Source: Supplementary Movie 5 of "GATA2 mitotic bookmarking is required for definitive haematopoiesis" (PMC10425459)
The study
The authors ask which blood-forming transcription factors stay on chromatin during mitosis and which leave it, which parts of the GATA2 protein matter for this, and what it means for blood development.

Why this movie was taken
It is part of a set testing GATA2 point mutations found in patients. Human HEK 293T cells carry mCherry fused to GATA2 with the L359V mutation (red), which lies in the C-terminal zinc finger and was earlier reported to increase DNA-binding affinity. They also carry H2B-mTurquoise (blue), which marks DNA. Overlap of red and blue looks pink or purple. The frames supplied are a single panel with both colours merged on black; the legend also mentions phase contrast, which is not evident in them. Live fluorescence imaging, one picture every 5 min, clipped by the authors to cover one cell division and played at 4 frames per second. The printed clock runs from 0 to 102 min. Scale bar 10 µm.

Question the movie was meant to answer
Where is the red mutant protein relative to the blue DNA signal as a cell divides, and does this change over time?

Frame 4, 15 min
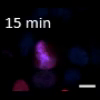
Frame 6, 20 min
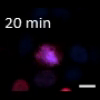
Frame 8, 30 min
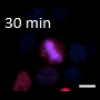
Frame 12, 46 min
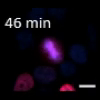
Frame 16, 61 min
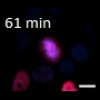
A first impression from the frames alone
The free GATA2(L359V) pool shrinks in two steps, one in early metaphase and one at sister separation. Frames: chromosomes are most H2B-dominated at 15 min. The mCherry haze is strongest at 20-30 min, falls by about half by 35 min, stays weak to 61 min and is gone at 66 min, while the separated sets look richer in mCherry than the metaphase plate. H2B in neighbouring nuclei does not fall at 66 min, so weaker H2B detection does not easily explain that shift. Inference: a single anaphase switch, such as CDK1 inactivation, explains only the second step. The first comes while the plate is held, so partial rebinding may start before anaphase, perhaps through falling local phosphorylation, changing chromosome accessibility or slow re-equilibration after envelope breakdown. A focus change at 30-35 min and near-saturated H2B are serious alternatives.

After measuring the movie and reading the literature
Mutant GATA2 haze fades as cell divides
In the one dividing cell shown, the faint cloud of mutant GATA2 around the chromosomes fades while they are lined up and vanishes once they separate, but both apparent drops fall on frames where the whole picture's blue brightness also jumped, so a true two-step re-binding is not established.

When the nuclear envelope opens, a factor held on DNA can spill into the whole cell. The question was whether the spilled pool of GATA2(L359V) returns in two steps, the first while the plate is still held. The tests that would decide this (z-stacks, separate channels, more cells, FRAP, kinase inhibition) cannot be run on this movie, and the two that could be run came out against the first step.

In this one cell the decline is there. Spill-corrected red beside the plate was about 23-26 display units at 20-30 min, about 13 at 35 min, 11-17 until 61 min and about 2 at 66 min. The first reader's eye was accurate on the size of both drops.

The first step is insecure. Between 30 and 35 min, blue in 3 of 3 uninvolved nuclei rose by roughly 35-40%, while red dipped in the two that carry it clearly. The plate widened and gained no red. That suggests an imaging change, probably focus, although neighbour edge sharpness did not show it. The spill correction uses blue and so is exposed to it. Raw red far from the plate falls gradually; a slow exponential fits slightly better than a step. Yet when neighbour blue had returned by 56 min the haze was still low and plate red about 10% higher. Some redistribution, or late gathering of chromosomes into the plate, is likely; one merged widefield plane cannot separate them. Wild-type GATA2 showed no pre-anaphase fall (0 of 1), but at 10 min sampling.

The anaphase loss is better supported, although neighbour blue jumps at 61-66 min too. It appears in 3 of 3 cells of chromatin-enriched factors: this one, wild type (10.3 to 3.8 to 0.5) and GFI1B (19.8 to 2.9). C373R and FOS decline slowly. Separated sets are not richer in mCherry at 66 min: red/blue was 0.81 at 61 and 66 min, 0.90 at 71 min, with blue clipped.

The paper reports retention, plots only metaphase ratios, and shows apparently this cell as stills whose haze narrows from 'Pro' to metaphase and is absent at telophase. Ikaros returning in anaphase under kinase control is the nearest opened precedent; a 501-factor study saw no obvious stage differences.

Verdict: seen, a fading off-plate signal completed in anaphase, in one L359V cell, of a known kind. Not shown, a separate early-metaphase step. Untested, any cause, including phosphorylation or accessibility. The authors' other L359V divisions (78 counted) could decide it.

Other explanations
1. True early-metaphase rebinding before anaphase (about 20%). For: haze stays lower at 56 min with neighbour brightness close to that at 30 min; plate red about 10% higher then; total red roughly flat (42.8-47.8k). Against: 1 cell; no plate gain at 30-35 min; 0 of 1 in wild type; phosphorylation and accessibility untested.

2. Late-congressing chromosomes, or plate rotation out of the single plane, counted as haze (about 15%). For: ragged clumps beside the plate at 20-30 min; off-plate blue also falls, 31.0 to 23.0, from 20 to 30 min. Against: at 25-30 min much outer red (9.5-27) has little blue (1-8), though the display floor and chroma compression could hide dim blue.

3. Pure focus, display or compression artefact for both drops (about 5%). For: neighbour blue jumps at both drops; black level clipped; blue saturated. Against: the anaphase loss is seen in 2 other movies.

4. Changed cell geometry diluting cytoplasmic signal: possible contributor, not measurable in this crop.

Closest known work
Nearest opened: PMC12457614. Ikaros leaves chromosomes in prophase and re-associates in anaphase; PBK inhibition makes it rebind in metaphase; CTCF returns later. Same: staged return at mitotic exit. Differs: C2H2 zinc fingers, eviction rather than partial release, no natural pre-anaphase step.

PMC10425459 (source, opened): stills of apparently this cell; GFI1B enrichment from anaphase. Differs: no time course for L359V.

PMC8897465 (opened): GAF is largely displaced to the cytoplasm while a pool stays on chromosomes. Differs: fly embryo; no two-step decline in the passages read.

PMC6353955 (opened): of its 501-factor study the authors say they saw no obvious differences between prophase, metaphase and anaphase. Nearest contrary statement.

PMC5156526 (opened): larger freely diffusing Sox2 fraction in mitosis; no stage-by-stage course in the passages read.

PMC6028534 (abstract only): condensin I binds in two steps, prometaphase and early anaphase. Similar shape, different protein.

Left as new: only a measured fading of the off-plate GATA2(L359V) signal before anaphase, in 1 cell, with an imaging confound.

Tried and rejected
Bleaching: total cell red roughly flat. Repeated frames: the 30-35 min change is between distinct frames 8 and 9. Neighbour edge sharpness did not detect a focus change (edge/core about 0.21), so focus versus exposure is unresolved. Neighbour blue alone explains little of raw off-plate red (residual 444 v 493 for a constant); adding it to a step or line gives residuals 65 and 66, no separation. Early FOS frames and the C373R track (split sets, red clumps) were unreliable, so no fine conclusion is drawn from them.

